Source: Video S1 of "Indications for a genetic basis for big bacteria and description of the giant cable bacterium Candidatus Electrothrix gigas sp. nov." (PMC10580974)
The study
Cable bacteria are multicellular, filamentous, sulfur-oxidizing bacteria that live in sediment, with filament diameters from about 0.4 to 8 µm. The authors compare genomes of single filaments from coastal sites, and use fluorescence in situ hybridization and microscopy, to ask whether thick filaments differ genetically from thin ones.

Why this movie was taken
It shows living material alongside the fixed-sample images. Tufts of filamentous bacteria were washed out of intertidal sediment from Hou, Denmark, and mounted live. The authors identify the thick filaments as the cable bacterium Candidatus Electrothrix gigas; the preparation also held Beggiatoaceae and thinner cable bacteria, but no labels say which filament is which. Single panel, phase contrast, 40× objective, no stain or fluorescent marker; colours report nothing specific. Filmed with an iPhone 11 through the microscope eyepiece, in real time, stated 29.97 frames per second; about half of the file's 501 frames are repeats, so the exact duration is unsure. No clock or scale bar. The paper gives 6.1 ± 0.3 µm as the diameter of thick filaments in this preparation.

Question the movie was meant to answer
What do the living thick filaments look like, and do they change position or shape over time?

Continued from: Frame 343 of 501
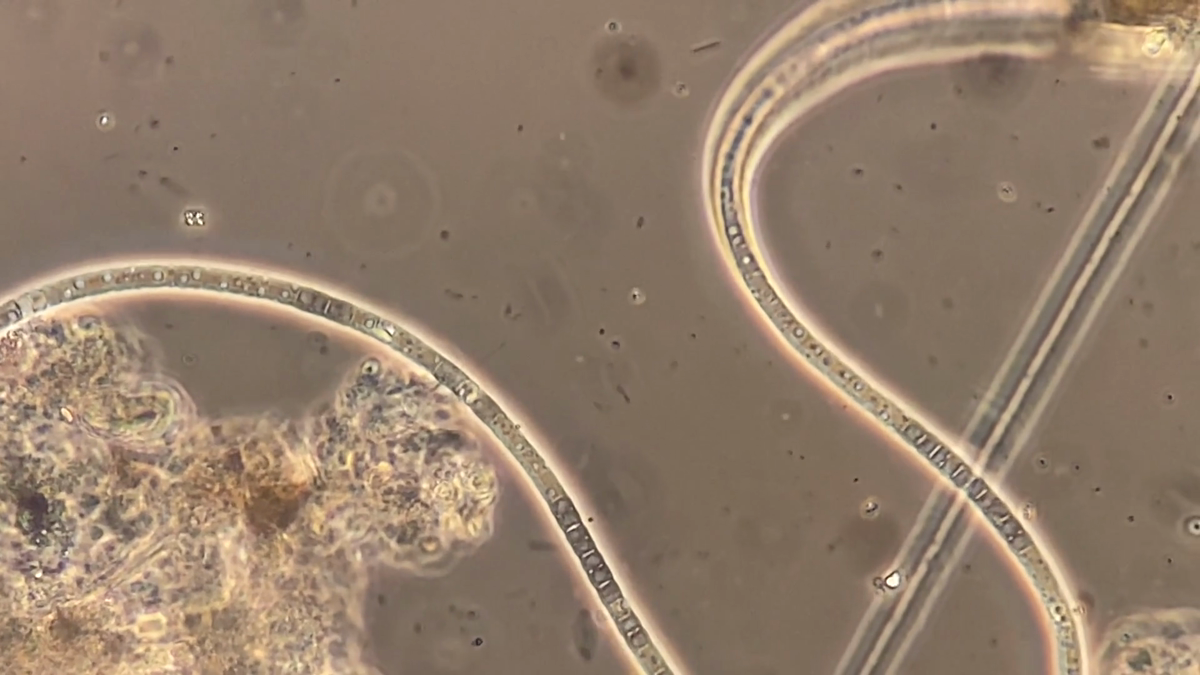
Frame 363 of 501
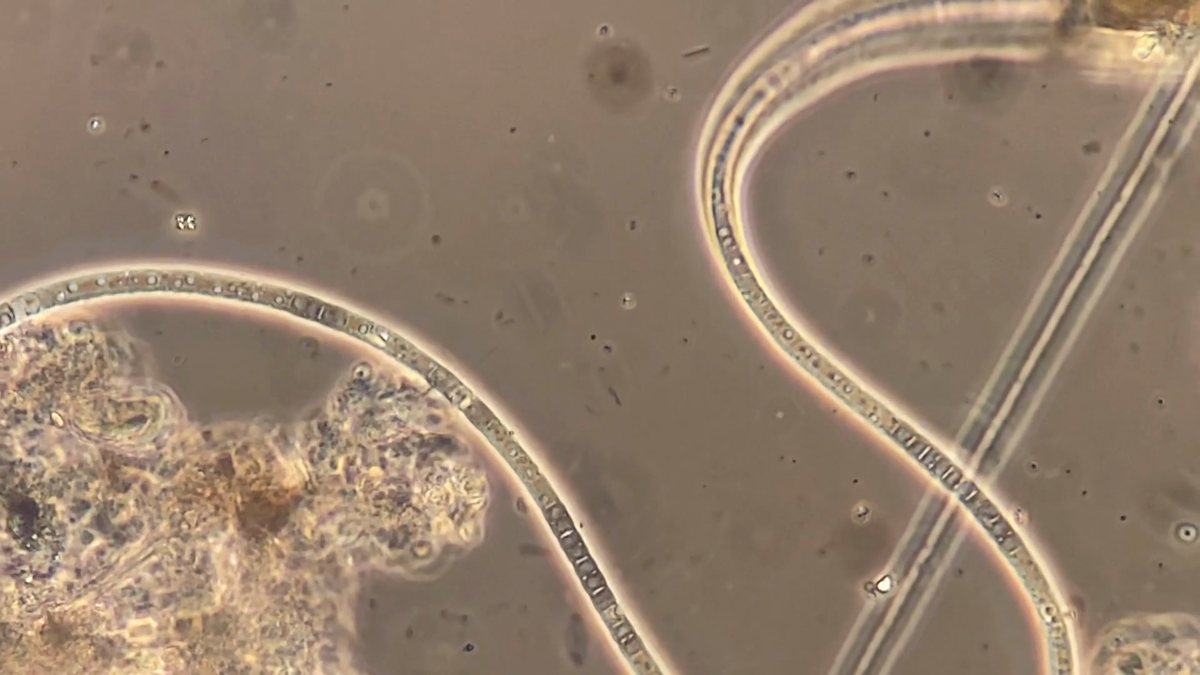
A small microbe, probably a flagellated bacterium or tiny protist, swims along the filament's aggregate-facing side against the chain's direction of travel. Its dark, oval body moves up from beside the dark stretch into the space near the aggregate, covering about 39 µm if the filament is 6 µm thick. That is nearly 60 µm/s, with no slowing. Neighbouring particles do not follow, so active swimming fits better than flow. It may be tracking the filament's surface or simply passing; in other work diverse bacteria flock around cable bacteria that are connected to oxygen (PMC10036481), but one lone pass cannot show attraction or feeding.

The chain creeps the other way, its angular bright body gaining about an eighth of the filament's width on the knob, some 0.8 µm in 0.7 s or less. The arch shows no deflection as the swimmer passes. The second chain slides a similar distance up into its loop. The contrast in speed separates swimming through water from slow, whole-chain gliding.

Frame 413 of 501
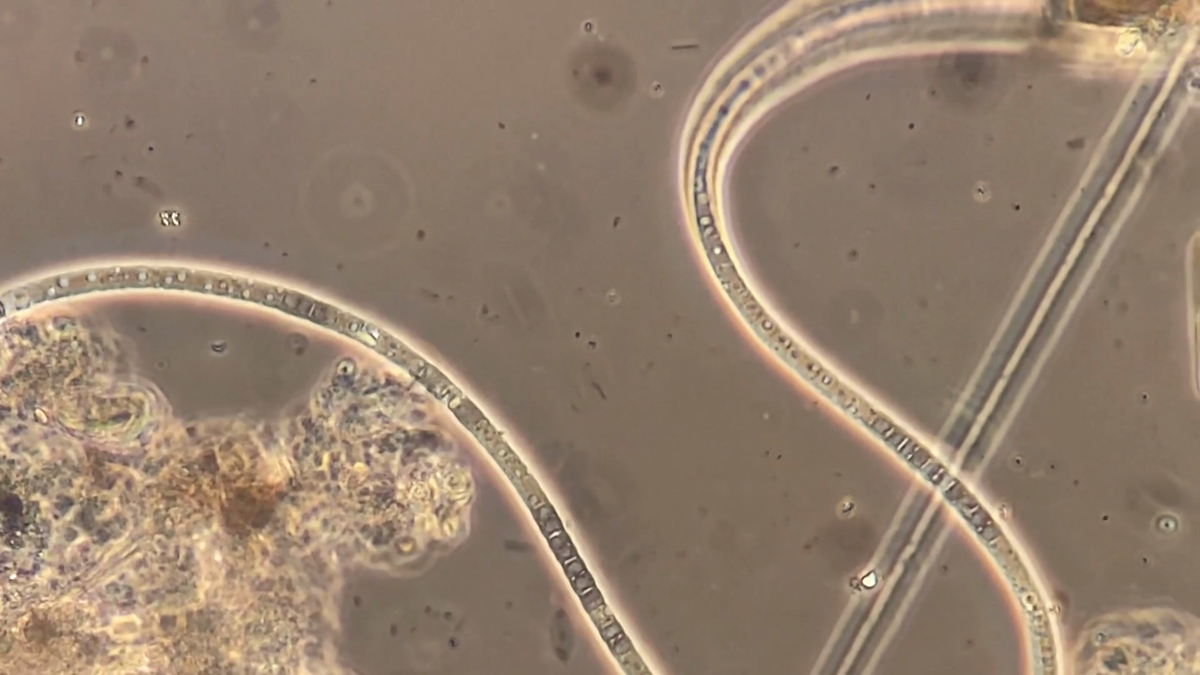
The swimming microbe completes its run along the first chain, slips between the chain and the aggregate's knob, and comes out into the gap beneath the arch. It can be followed almost without a break for about 95 µm in 1.7 s or less, still near 60 µm/s. Following the chain's flank this closely fits either swimming beside a surface or being confined by it.

Both chains keep gliding. The second slides about a third of its width, roughly 2.2 µm if it is 6 µm thick, up into its out-of-focus loop, and its bright bodies keep their order. The loop bows outward by about another 0.7 µm, and its far arm carries its cells less than half as far, so the chain bends as well as slides. The chain over the aggregate continues toward its dark stretch by about 1.8 µm, its angular body moving farther past the knob.

The two advance at about 1 µm/s or slightly more, in roughly opposite directions across the view, while free particles share neither motion. A single current cannot easily explain this, so each chain is probably self-propelled. Neither direction reveals what, if anything, guides it.

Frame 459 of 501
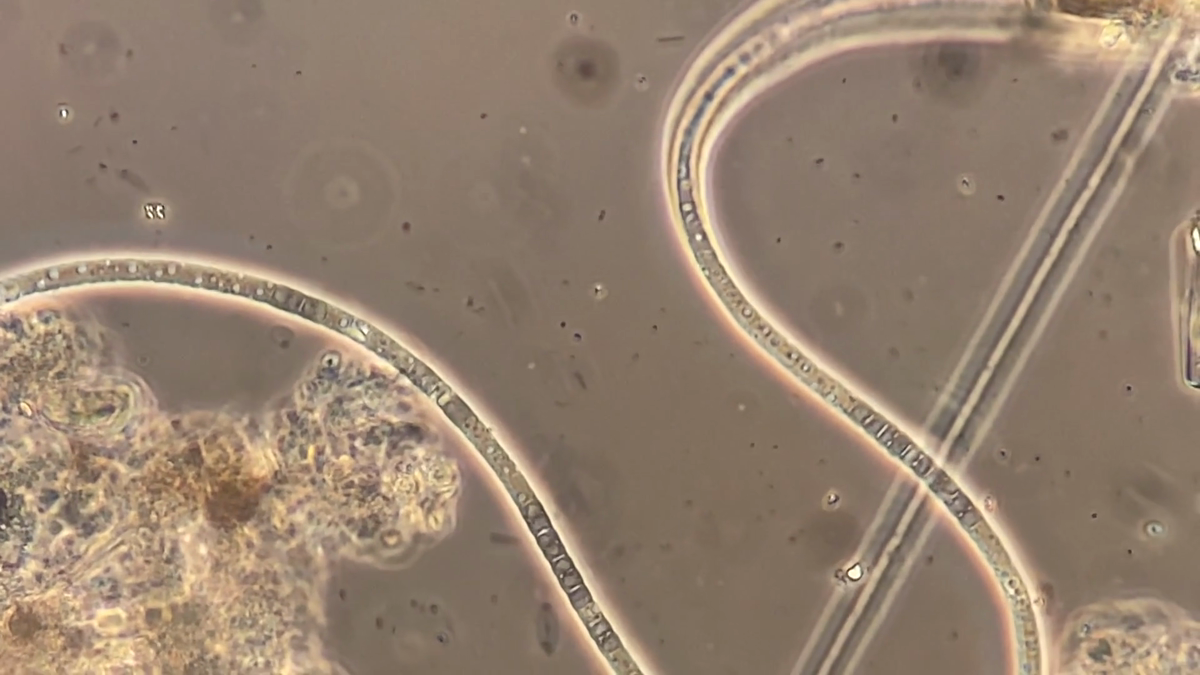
Both chains keep gliding. The second chain's bright body at the start of the out-of-focus loop gains roughly a third of the filament's width on nearby free particles, about 2.1 µm if the chain is 6 µm thick. The chain over the aggregate moves toward its dark stretch by about a quarter of a width, or 1.6 µm, with the angular body gaining on the knob. Over 1.5 s or less, that is about 1.4 and 1.0 µm/s. The arch does not visibly change, but the second chain's loop bows outward by a further half micrometre or more. Its far arm passes on well under half of what arrives, so feeding from below still explains the growing bend.

The oval microbe crosses the rest of the gap beneath the arch to the far shoulder of the aggregate, travelling about 35 µm in half a second or slightly more, then is lost from view. At about 60 µm/s it matches the swimmer that came along the chain, and the two paths join, so it is very probably the same cell. Whether it settled or left the focal plane cannot be told.

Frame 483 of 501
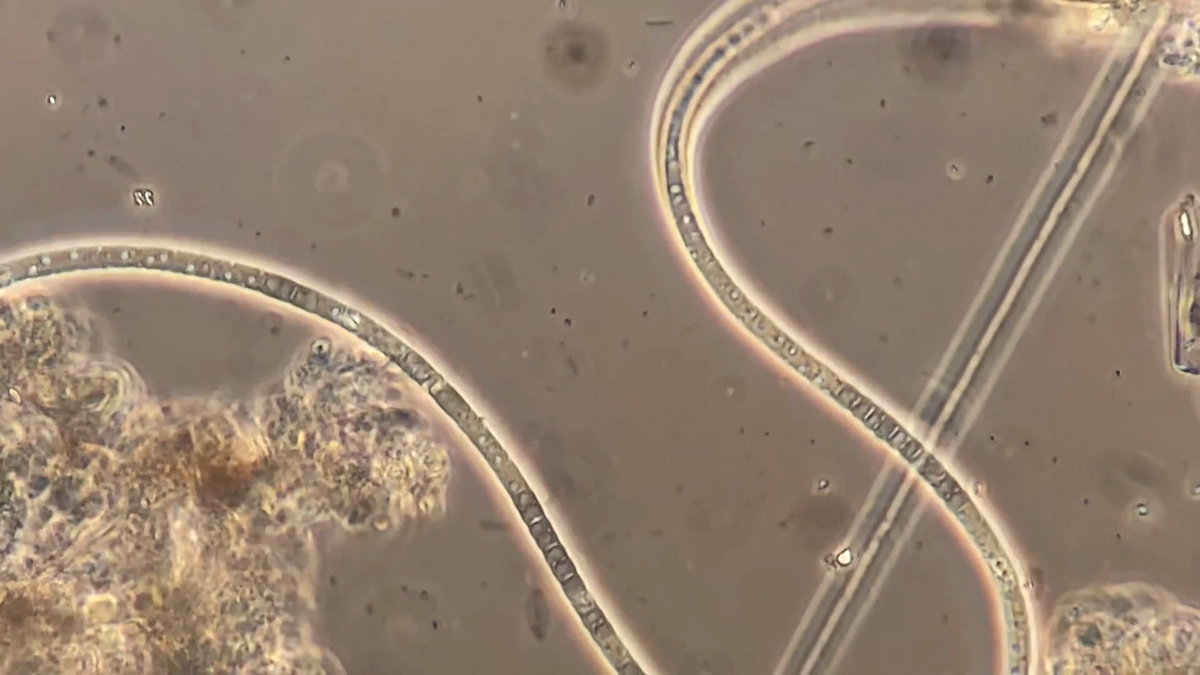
The chain draped over the aggregate continues its slow glide toward the dark stretch. Its angular bright body and the round bodies behind it gain about a seventh of the filament's width on the aggregate's knob, or roughly 0.9 µm in 0.8 s or less. Added together, the shifts since frame 87 come to slightly over two filament widths, about 13 µm in 13 s or less, so travel has been persistent, in one direction, at around 1 µm/s.

The second chain advances as well, by about a sixth of a width or 1 µm, up into its loop, which edges outward a little more. A distance this small is near the measurement limit for so short an interval, but it continues an unbroken run.

The bodies keep their order in both chains, so the cells neither bunch nor separate as they travel. Crisper cell contents and altered aggregate texture appear together, pointing to focus rather than remodelling.

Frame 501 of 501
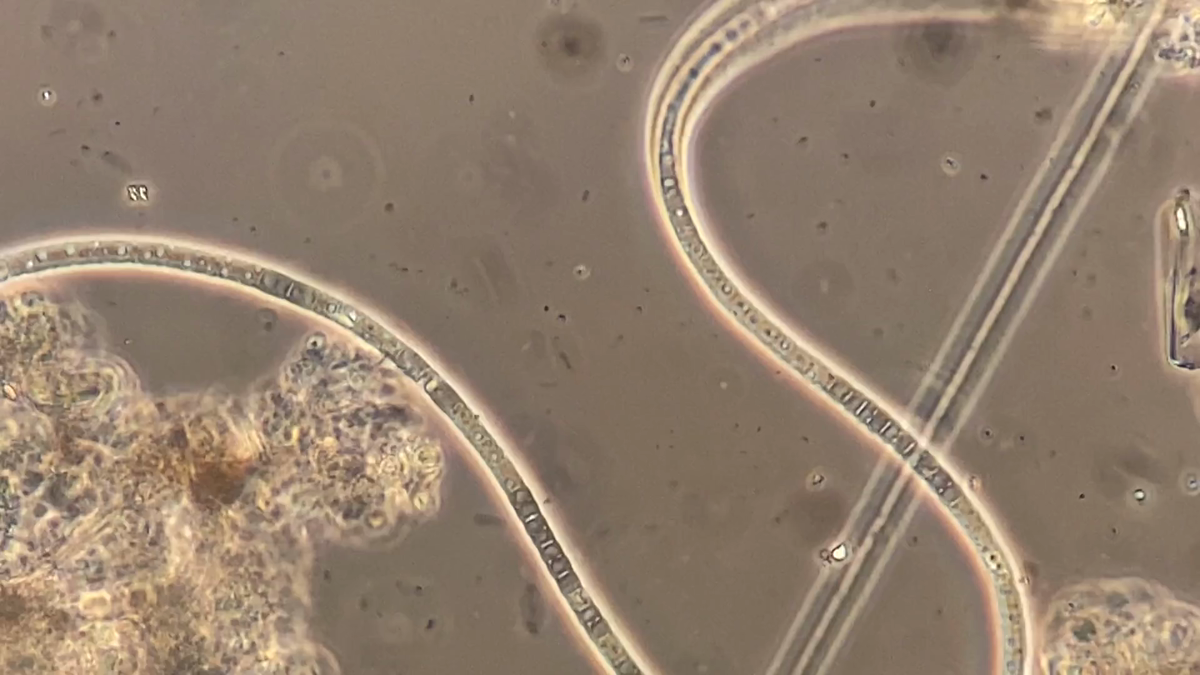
The chain draped over the aggregate is still gliding toward its dark stretch as the movie ends. Its angular bright body gains about a tenth of the filament's width on the aggregate's knob, or 0.6 µm in 0.6 s or less. The round bodies follow in file, and the arch holds its form. Since frame 87 the chain has travelled a little over two filament widths, some 14 µm in 14 s or less, with no reversal. The second chain also slips on by about 0.7 µm, and since frame 87 its cells have moved nearly three widths, about 17 µm, up toward its loop.

The movie therefore shows a change of position in both chains and a change of shape in one. The first slides along a fixed arch, with only its lower part shifting sideways by about 2 µm. The second has bowed its loop outward by roughly a filament width since the start. Propulsion shared along many cells, perhaps by adhesion or secreted slime, is a reasonable guess. Gliding also occurs in *Beggiatoaceae*, so neither motility nor inclusions settle which organism each filament is, and nothing here shows what guides the direction or whether electrons are flowing.

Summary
Cable bacteria are chains of cells that share an envelope. In other work, that envelope carries electrons between sulfide-oxidizing and oxygen-reducing cells, and gliding probably helps a chain span the two zones. Here, two thick chains glide along their own length throughout the movie. Times follow the stated frame rate and could be upper limits. Distances assume a filament 6.1 µm thick.

From the first frames to 16.7 s (frames 1–501), the chain over the aggregate slides steadily past the knob by about 2.7 widths, 16 µm at about 1 µm/s. The second chain slides about 3.4 widths, 21 µm at about 1.2 µm/s, up into its out-of-focus loop. Neither stops or reverses, although the drifting view hides this over short intervals.

The second chain also changes shape. Its loop bows outward by about one filament width, 6–7 µm, while nearby particles and the crossing filament stay put. From about 11 to 14 s (frames 333–430), a small microbe swims along the first chain and across the gap beneath its arch at 40–60 µm/s. Changes in cell appearance track focus, so they do not show remodelling.

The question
Yes, both position and shape change. The thick filaments are flexible, unbranched chains of short cells, some stretches dark and block-like, others pale with bright inclusions (frames 1, 87, 501). They change position: frames 1, 87, 271 and 501 show the angular body passing the aggregate's knob, and the second chain's dark stretch moving up past the crossing. The first chain's arch holds its form, and only its lower part shifts sideways by about 2 µm. The second chain's loop widens (frames 20, 271, 485). No contraction or division is resolved. Without labels, the chains could be *Ca.* Electrothrix gigas or Beggiatoaceae. Gliding fits best, but the ends are out of view, so an outside pull remains possible.

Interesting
1. The loop probably grows because chain enters it faster than it leaves. Between frames 61 and 480 about 17 µm arrives along the lower limb, but only about 8 µm passes along the out-of-focus far arm, and the outward bow is about the right size to hold the difference. The far arm may be held by sediment while the rest pushes. Cable bacteria elsewhere push half loops forward (PMC12449579), and gliding cyanobacteria buckle when they meet an obstacle (PMC11178357). Following the far end in focus would test this.

2. The two chains may be one folded filament. One slides out of view at the same edge where the other enters, with the same width. This is a guess. The second chain is about a quarter faster, so a single filament would have to be drawing in its hidden fold. A wider view tracing both to their ends would test it.

3. Cell contents differ in blocks along a chain, and the blocks survive refocusing and travel with the chain. They could reflect storage, age or metabolic state. I am fairly sure of the difference, not its cause. Raman microscopy for sulfur and polyphosphate, followed by FISH on the same filament, would test both content and identity.

